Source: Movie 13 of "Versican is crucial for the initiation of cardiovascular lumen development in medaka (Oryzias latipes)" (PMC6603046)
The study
The authors use medaka (Oryzias latipes), a fish whose transparent embryos develop outside the mother, to study the extracellular matrix proteoglycan versican in heart and blood vessel development. They compare wild-type embryos with a recessive mutant line from an ENU mutagenesis screen.

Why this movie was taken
It records how wild-type embryos behave when touched with a needle, as the control for a companion movie (Movie 14) of the mutant. The view is a single greyscale panel with no fluorescent marker described, apparently in transmitted light. Several embryos are in the field; the caption speaks of one WT embryo and does not say which is touched. Embryo age, temperature, use of anaesthetic, frame interval and scale are not stated, and no clock or scale bar is printed. Only about half of the 910 frames are distinct, so repeated frames are not pauses in the embryos' behaviour.

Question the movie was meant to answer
Do wild-type embryos move when touched with a needle, and if so, how?

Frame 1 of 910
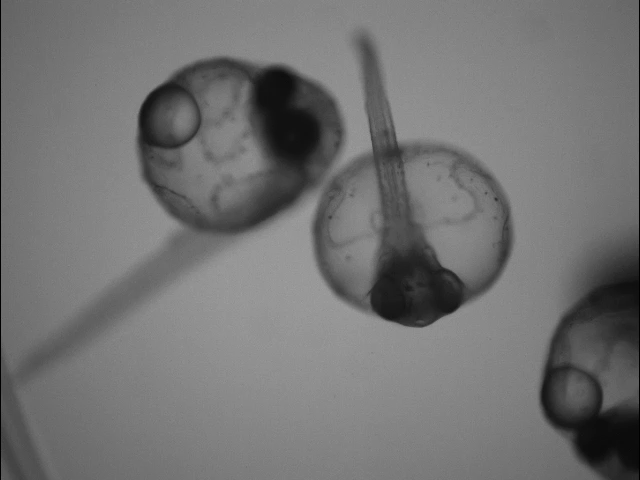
These medaka embryos should carry a simple sensorimotor circuit that a needle touch can test. In fish embryos generally, touch excites sensory endings in the skin (trigeminal neurons over the head, Rohon-Beard neurons over trunk and tail). The signal passes through hindbrain and spinal interneurons to motor neurons, which contract the segmented axial muscle on one side while inhibiting the other, so the body bends. A response would therefore show that skin sensation, central wiring and muscle all work, giving the wild-type baseline for the mutant.

The embryos appear to be out of the chorion, since no shell encloses them and the central embryo's tail extends freely beyond its yolk. Large pigmented eyes and a long free tail suggest late somite stages or later, when fish embryos usually can move. The yolk still supplies nutrients, and vessels loop across its surface to link it to the embryo's circulation, although one still frame cannot show flow. A neighbour displays the single large oil droplet typical of medaka.

The central embryo lies dorsal side up, its trunk nearly straight, with no bend that would indicate active swimming. No needle contact is evident; the blurred bar at the far edge could be the needle or another tail. This appears to be the resting state.

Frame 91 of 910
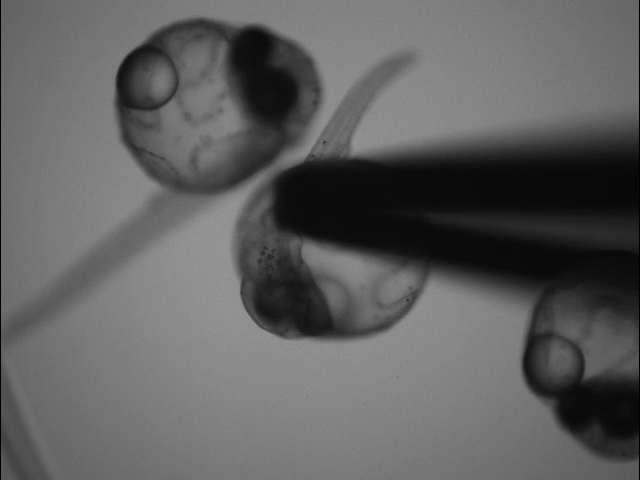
The central embryo has been turned onto its side by the tool, and this is not yet clear evidence of a touch reflex. The tool pressed steadily on the edge of its yolk while the trunk stayed straight. Within about four frames, with the tool still against the yolk, it then rolled so that its trunk, seen in profile, curves along the yolk with the tail pointing away. An active bend driven by one-sided muscle contraction should relax or reverse quickly, but this posture persisted after the tool withdrew and again while it lay over the trunk. The curve is concave toward the yolk, whereas axial muscle mainly bends fish left and right, so it is probably the body's existing wrap around the yolk, hidden earlier in dorsal view.

A brief contraction during the roll remains possible. Yolk contact may have excited skin sensory endings only weakly, if at all. The neighbours shifted together without changing posture, suggesting movement of the dish.

The touching tool is the dark, two-pronged instrument; the pale bar is not it.

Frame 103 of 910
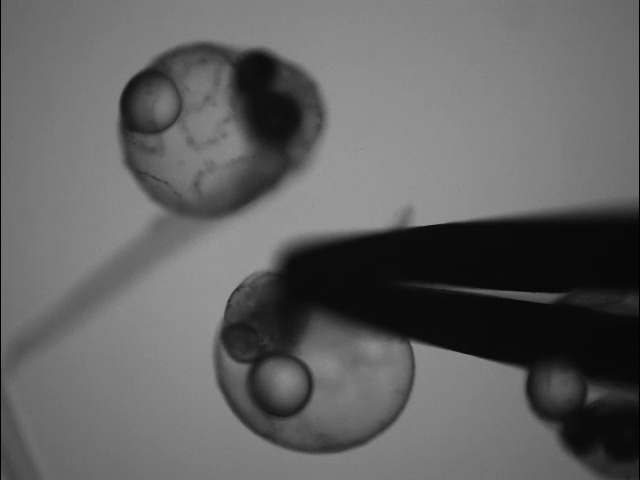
The central embryo is mostly being moved passively, but its tail now gives the first candidate for an active movement. As the instrument pressed beside the trunk, the embryo was pushed away and rolled further, bringing one round eye and the oil droplet into view. The droplet lies in the yolk, so its appearance tracks body rotation, and the yolk stays round and intact. The tail's tip curled and then looked straight and narrow during this fast roll. A muscle twitch could contribute, but turning the flattened tail edge-on would look much the same.

The embryo then stayed still under the instrument until, at the end, the tail tip swung sideways while the eye and droplet held their positions on the yolk. Instrument and neighbours shifted together, suggesting a shift of the whole view, which does not account for this extra swing. One-sided axial muscle contraction could, perhaps triggered by touch, but the instrument hides the tail base and could be deflecting it. A reversal or repeated beats would favour a reflex.

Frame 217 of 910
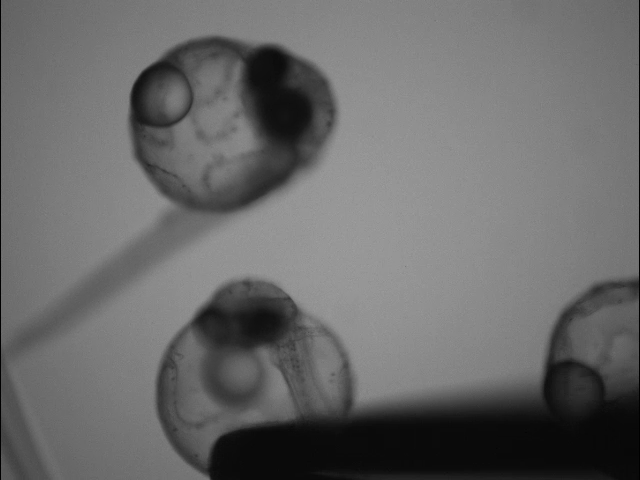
The central embryo now shows the strongest evidence so far for an active touch response: its axial muscle swings the tail from side to side, folds the body into a tight coil, opens it and folds it again. With the instrument withdrawn, the tail first lay extended in a gentle curve, its segmented muscle visible, and it kept that posture until the focused tool pressed on the yolk beside the trunk. Within a few frames the tail swung over toward the head, back out, and then doubled back beside the head as the tool left. The tool also rolled the body, so it may have supplied part of the first swings.

The later bends need no push. With the tool clear, the coil opened until only the tail end was hooked, then closed again at once beside the head. The fold lies to one side of a head showing both eyes, as expected if muscle on one flank shortens while the other is inhibited. The coil finally opened more slowly beneath the returning blurred tool and the trunk came to lie straight, so muscle probably relaxed. In zebrafish embryos one touch can evoke up to three alternating coils (PMC4179717), and this bout could be similar.

At the latest approach, over the lower yolk, head and visible trunk hold still; the tail is hidden. The neighbours never coil, which ties the response to the handled embryo.

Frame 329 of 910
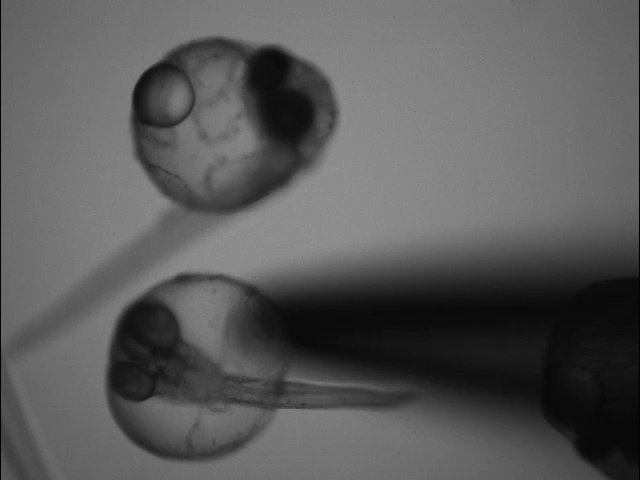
The central embryo repeats the sequence of contact, roll, bend and recovery, which strengthens the case for a touch response. The tool first pushed it by the lower yolk until it lay in profile beside its neighbour, and its trunk and tail did not bend. They then held nearly still while the blurred instrument hovered over them, probably above the body and not touching the skin. When the sharply focused instrument next pressed on the yolk beside the trunk, the embryo rolled until its oil droplet faced us. This turn could be a push, a muscle contraction or both.

As the tool slipped off, the embryo turned dorsal side up with both eyes visible, its tail drawn sharply to one side and its end hooked the other way. Such a double curve fits muscle contracting in opposite senses along the body, although water drag could also trail the tip. In this orientation the main arc is a sideways bend, as expected when muscle on one flank shortens. The hook vanished and the arc opened steadily while the instrument was clear of the tail, so muscle relaxed by itself; only the last straightening happened under the returning blurred tool. No sustained swimming follows. The neighbour above stays unchanged.

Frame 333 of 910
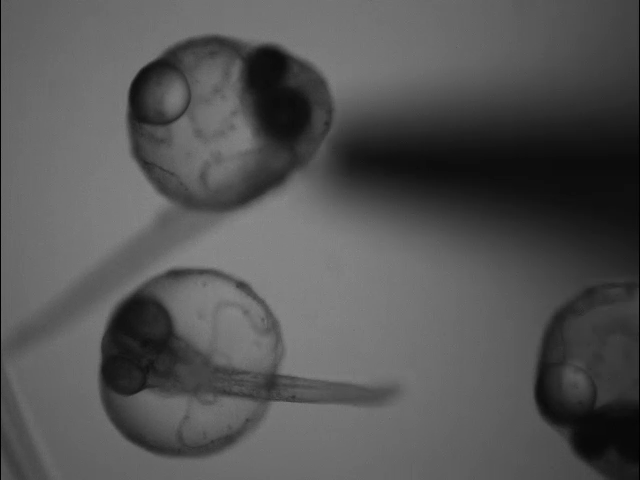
The central embryo is at rest again, with its axial muscle relaxed on both flanks. Its trunk and tail stay straight, dorsal side up, after the instrument has moved clear of its yolk. Nothing is now holding the body in line, so the straight posture is its own. This supports muscle relaxation as what now maintains it, although the instrument may still have helped the earlier straightening. No second bend or swimming beat follows. The tail tip looks slightly shorter and softer, which could be a small tilt or flick and is too slight to call a response.

With the instrument gone, vessel loops are visible over an intact, round yolk, so handling has caused no obvious damage.

The instrument's blurred tip now ends beside the upper neighbour's head, probably above it, and that embryo keeps its posture. Without clear skin contact, its stillness does not test the reflex. All the embryos drift slightly together, which fits movement of the dish or fluid.

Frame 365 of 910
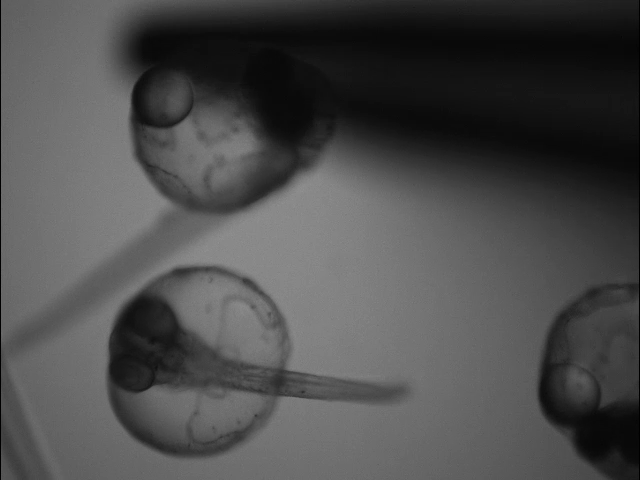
The central embryo stays at rest while nothing touches it, so its earlier bends look tied to handling and less like spontaneous twitching. Fish embryos can also coil spontaneously when spinal circuits fire rhythmically without touch. Here, though, the trunk and tail stay nearly straight while the instrument leaves the view and returns elsewhere. With the frame interval unknown, this quiet spell may be too short to exclude occasional spontaneous coils. The embryo drifts and perhaps tilts very slightly, but without the sideways curve that one-sided muscle contraction would produce.

The instrument now lies over the upper neighbour's head and part of its yolk. That embryo shows no roll, since its oil droplet keeps its place on the yolk, and its visible body does not bend. The instrument is still blurred and probably above the skin, so the touch pathway may not have been activated. Its shadow across the eyes has evoked no visible movement so far, though the darkened head could hide a small one.

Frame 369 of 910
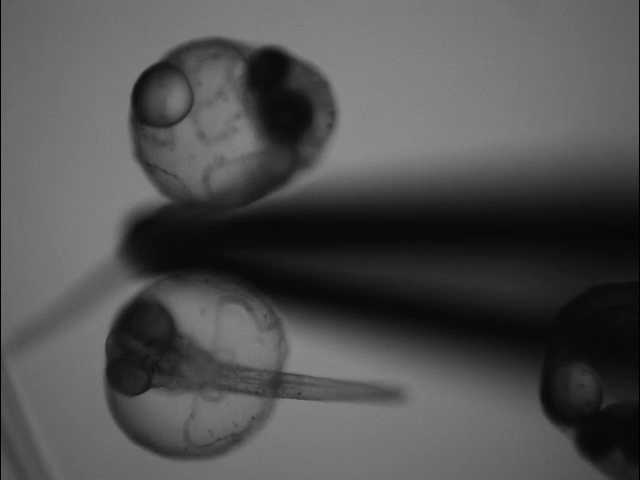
The central embryo shows no reflex as the instrument sweeps between it and its upper neighbour; its axial muscle stays relaxed. The blurred tool now overlaps the near edge of the central yolk, yet head, yolk and straight tail shift together by a small amount, away from the tool. A muscle-driven movement would bend the trunk relative to the head, so a push from displaced fluid is more likely. The upper neighbour barely moves, so a shift of the whole dish does not explain this drift.

The upper neighbour's head is now uncovered, with both eyes visible and its oil droplet and visible body in the same positions. This rules out a lasting bend or roll while the tool covered it, although a brief twitch could have been hidden. The tool probably stayed above its skin, so touch-sensing neurons may never have been excited. Its stillness therefore suggests that a passing shadow and moving water evoke little visible response here, but does not show that its touch reflex is absent.

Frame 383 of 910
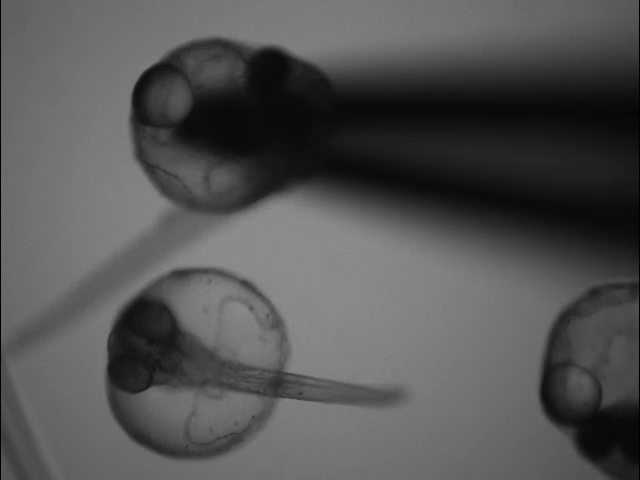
The central embryo gives no response as the instrument passes directly over its yolk, one side of its head and the base of its trunk, then leaves. Its trunk and tail stay straight and its head keeps the same orientation, so neither flank's axial muscle contracts enough to bend the body. The tool stays strongly blurred and does not dent the yolk or roll the embryo, so it probably passes above the skin without exciting the touch-sensing endings.

Because this embryo bent earlier around handling, its stillness makes a shadow or stirred water an unlikely trigger for those bends and favours direct mechanical contact. Habituation or fatigue after repeated handling could also quiet the reflex, and these frames cannot exclude it.

The instrument now lies over the upper neighbour's head and yolk again. That embryo's oil droplet and yolk outline hold their places, so it has not rolled, but its covered head and trunk could hide a small twitch.

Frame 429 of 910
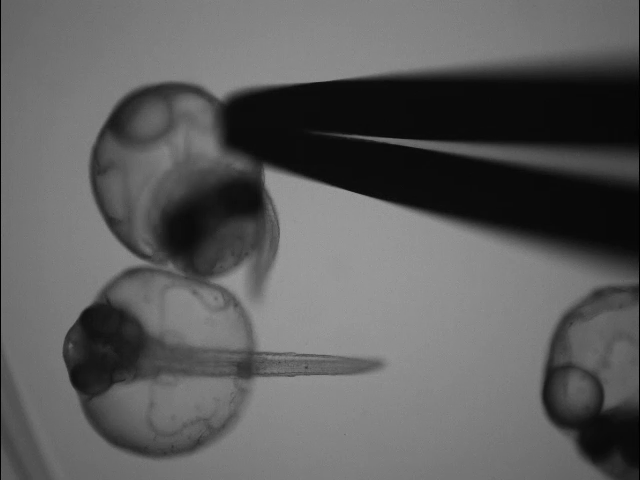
The upper neighbour now gives its first candidate touch response, as the instrument finally reaches its depth. While the tool passed over it out of focus, its posture held. Once the tool came into focus over the yolk with its prongs across the head, the embryo tilted, its oil droplet turned, and its tail came into focus with segmented muscle. The pale bar noted earlier was therefore this embryo's tail, out of focus. The tail then bowed into a double curve and, two frames later, swept in around the yolk.

Moments later the embryo has rolled to show both eyes, and the tail lies curved beside its head. A roll alone could foreshorten the tail, but the bowing and the sweep resemble the central embryo's earlier fold, so axial muscle contraction probably contributes. The tool still presses against the yolk, so push and reflex cannot yet be fully separated.

The central embryo is turned and shoved aside, yet its trunk stays straight. This begins as the neighbour's tail sweeps past its head, before the two yolks meet, so tail contact or moving water probably started it. The later yolk contact also evokes no bend, perhaps because it stimulates the skin's touch endings too weakly.

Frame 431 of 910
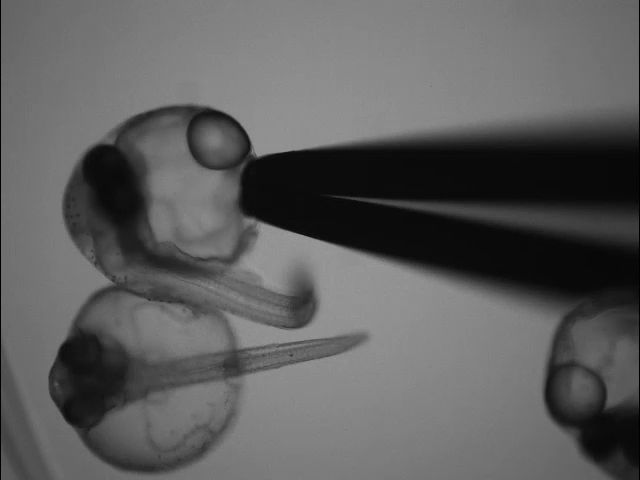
The upper embryo now uncoils and bends its tail differently, strengthening the case that its axial muscle is answering the touch. Within two frames, the tail that lay curved beside the head has extended away from it, with segmented muscle in view, and its end hooks sharply. The embryo has also rolled into near profile, bringing its oil droplet into focus beside the tool. From this side a left-right bend points toward or away from us, so the blurred, foreshortened tip fits one-sided contraction near the tail end.

The tool presses only on the yolk near the droplet and nothing visible touches the tail, so a push could turn the body but would not directly make the hook. Water drag on a tail whipping round could, however, and one hook does not show alternating beats.

The central embryo is displaced and turned by its neighbour with head and straight trunk moving as one, a passive shift without a bend.

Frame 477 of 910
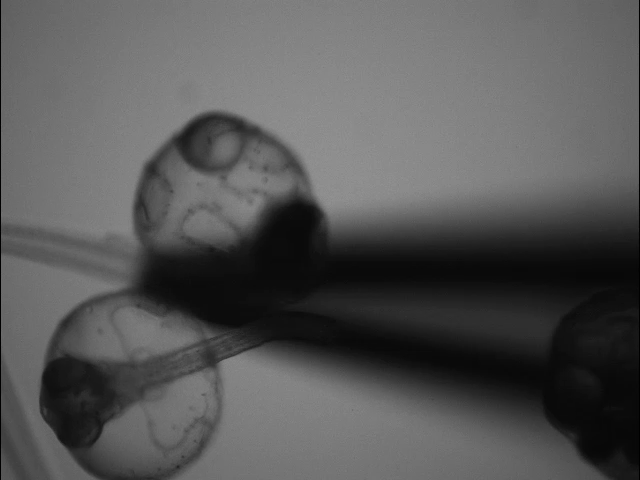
The upper embryo's bout of movement turns its body nearly end for end, and its axial muscle then relaxes. Within two frames of the hooked bend its tail had whipped, blurred, to the opposite side of its kinked base. The head then came round toward the tool while the tail drew in against the yolk and extended from the opposite side, its end still foreshortened. Soon the tail lay straight, its segmented muscle visible. This fast bend, turn and re-extension fits successive axial contractions after touch, although the tool may have supplied part of the turn and the sides of the bends cannot be read.

One brief flick follows: with the blurred tool over its head, the head turns and the tail end curls up, and two frames later both are back. Such a fast there-and-back movement is probably a second, weaker contraction, evoked or spontaneous. The embryo then holds its posture while the tool hovers, probably without touching, as the fading focus on its tail suggests a slight tilt.

The central embryo, still through all this, late on curves its tail end away from its neighbour while its head and trunk base stay fixed. This could be a small local contraction, but contact with the neighbour or the approaching tool might also deflect it.

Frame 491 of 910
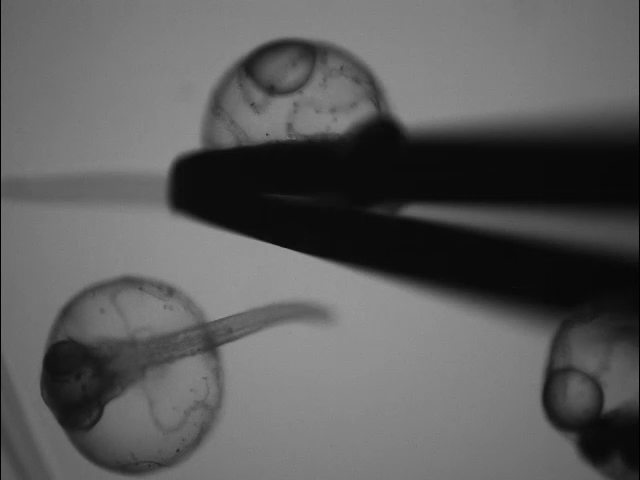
The upper embryo is now touched again, but what it shows is mostly passive displacement, with no clear reflex yet. As the instrument descends into focus over its head and yolk, the embryo at first holds its posture. It then shifts quickly away from its neighbour along with the tool. Its tail stays extended and straight, swinging only slightly and changing from a two-edged outline to a uniform blade, which fits a modest tilt or roll of the whole body. One-sided axial contraction should curve the tail, and no curve appears, although the tool hides the head and trunk, where an early bend could begin. The yolk stays round and its oil droplet keeps nearly the same place.

The central embryo keeps its gently curved tail end after both tool and neighbour have moved clear, so continuing contact is not holding it there. With a softly focused tip and no reversal, this is more likely a resting posture or slight tilt than a twitch, though weak sustained muscle tone is possible.

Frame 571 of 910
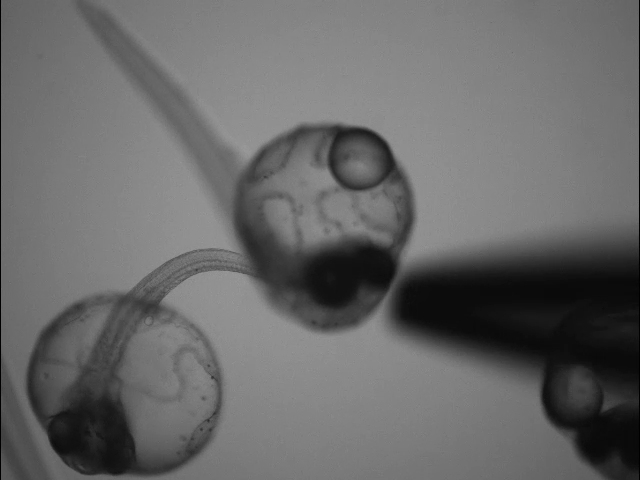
Both embryos now bend vigorously, and the central embryo gives the clearest rhythm so far: its axial muscle folds the tail over the yolk three times and swings it toward the opposite flank in between. The instrument had just lain across its tail end, perhaps brushing it. Within two frames of the tool leaving, the trunk bent and the tail doubled back; it then opened past the body line to the other side, folded again and held, swung across again, and folded a third time before opening to a broad arc with its end against or under the neighbour. Both eyes stay visible, so these are sideways bends from alternating flanks, and nothing is pushing them. In zebrafish embryos one touch can evoke up to three alternating coils, but spontaneous coils look much the same (PMC4179717), so an after-response to touch is likely but unproven.

The upper embryo responds to the preceding shove along its head and trunk. Within a few frames its trunk folds tightly while the tail whips across; the body opens, folds a second time with the tool no longer touching, then straightens. When the tool later dented its yolk near the oil droplet, the body rolled but the tail stayed straight. The yolk rounded up again, so its covering is elastic and intact. This firm yolk contact evoked no clear bend, consistent with weak drive to the touch pathway there, or with habituation.

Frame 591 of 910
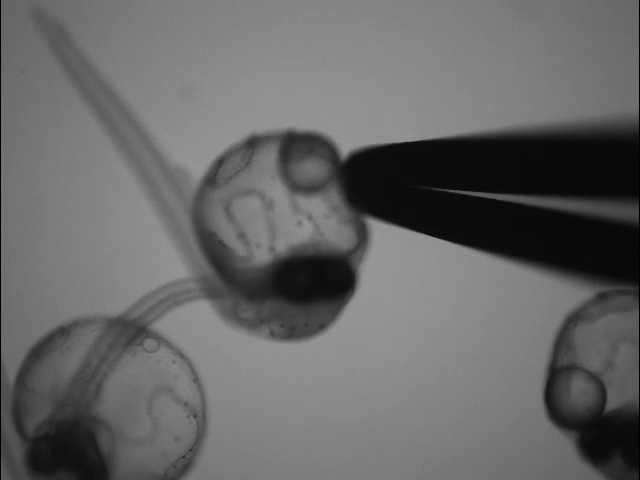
The upper embryo is pushed and rolled as the instrument reaches its yolk, without a visible reflex. While the blurred tool crosses the head and yolk, the embryo holds its posture. Once the tool is in focus against the yolk beside the oil droplet, the embryo moves away from it and the yolk flattens slightly at the contact. The head turns and the tail changes from a uniform blade to a two-edged outline, but the tail stays straight, so the whole body is probably tilting without one-sided axial contraction. This is another firm yolk contact with no bend, again fitting weak touch drive there or habituation, though a delayed response remains possible.

The central embryo is carried along and slips out of focus, its tail still broadly arched with its end at or beneath the neighbour. Its earlier unfolding has stalled; contact may be holding the arc, or some muscle tone remains. The embryo at the far edge stays put, so the shift is not dish movement.

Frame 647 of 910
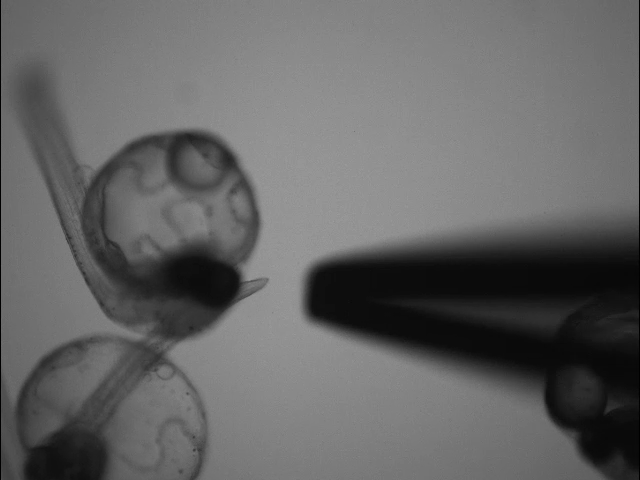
The upper embryo gives another clear touch response, and this time the contact includes its head. It held its posture after the yolk press eased and while the blurred tool hovered over its head. Once the tool came into focus over the eye and the yolk beside it, the trunk folded beside the yolk within a few frames and the tail kinked away from it. A push could shift the body but would hardly fold a trunk on the far side, so axial muscle contraction is the better reading, probably driven by trigeminal touch neurons through the hindbrain. With the tool clear, the tail unfolded and straightened, its tip out of focus, which fits muscle relaxing. This response weakens habituation as the reason for the quiet presses on yolk alone and fits weaker touch drive there, although yolk and head were touched together here.

The embryo also ended farther from the tool, by push, thrust or both. As it moved, the central embryo's arched tail straightened, its tip emerging beyond the neighbour's head, so contact may have been holding that arc.

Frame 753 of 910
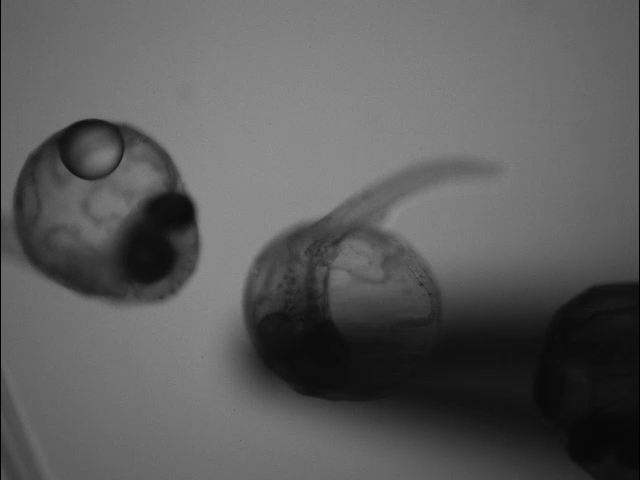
The central embryo bends repeatedly through this interval, and the first bend is clearly muscular. With the instrument out of view, its tail leaves the straight pose beneath its neighbour and arcs across its own yolk while the head hardly moves, then stays folded. One-sided axial contraction explains this better than a push. It could be an after-response to handling or a spontaneous coil, which weakens my earlier claim that its bends are tied to touch.

The tail has opened again by the time the instrument covers the head. Under the focused tool the embryo is then displaced and turned, and its tail swings out, across to the other side of its base and back, before folding sharply against the yolk. The tool supplies some of this, but the swings and the fold are probably contractions. Once the tool lifts, the tail reopens gradually until it is nearly extended. When the tool returns to the head end, the tail folds tightly again within two frames, and then opens to a broad arc even while the tool stays beside the head. That second fold is the closest match between head contact and a bend in this embryo, and its opening shows that continued contact does not hold it.

The upper embryo also rolled and moved away as its neighbour turned, then kept still, so that shift may be passive.

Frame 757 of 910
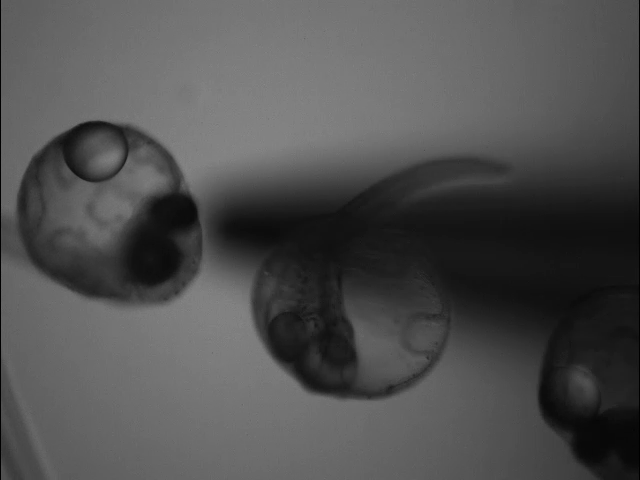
The central embryo does not respond as the instrument passes from its head over its trunk to the base of its tail. Its head keeps its orientation, and the tail holds the same broad arc while moving with the yolk by the same small amount, so the axial muscle adds no new bend. The tool stays strongly blurred and does not dent the yolk, so it probably passes above the skin without exciting touch endings. The tail comes into slightly better focus, which suggests a small lift or tilt of the body.

The arc has also stopped opening. Either some muscle tone remains on one flank or this is now the resting curve. The interval is too short to tell, and the tool hides the tail base, where a small twitch could be missed.

The upper embryo shifts slightly but keeps its droplet and head in place, though the tool tip now ends close to its head. Without visible contact, its stillness does not test its reflex.

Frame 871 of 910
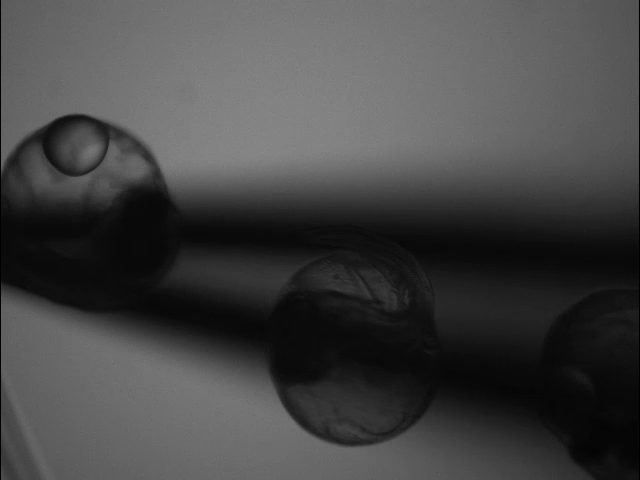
The central embryo bends vigorously again, now using both flanks. Its tail holds the earlier arc while the blurred instrument hovers, then doubles into a tight loop against the yolk within two frames while the tool works on its neighbour. As the tool lifts, the loop opens back into the arc. With the tool still out of focus above it, the tail then crosses over within four frames and the body turns, leaving a hook that slowly widens and finally closes over the yolk as the tool returns. With the trunk apparently still dorsal side up, this hook curves toward the flank opposite the earlier arc. Contraction therefore seems to have switched sides, as crossed inhibition in the spinal cord allows, and the arc was not a fixed resting curve. The shaft may have touched the embryo unseen, so a touch response and spontaneous coiling both remain possible.

The upper embryo is rolled and carried along under contact near its head, bringing both eyes into view, then largely turns back. As the tool lifts, its head turns the same way once more for about two frames and returns. A push could explain the first turn; the second could be a brief contraction or the tool slipping free. Its tail is mostly hidden, and no clear trunk bend shows.

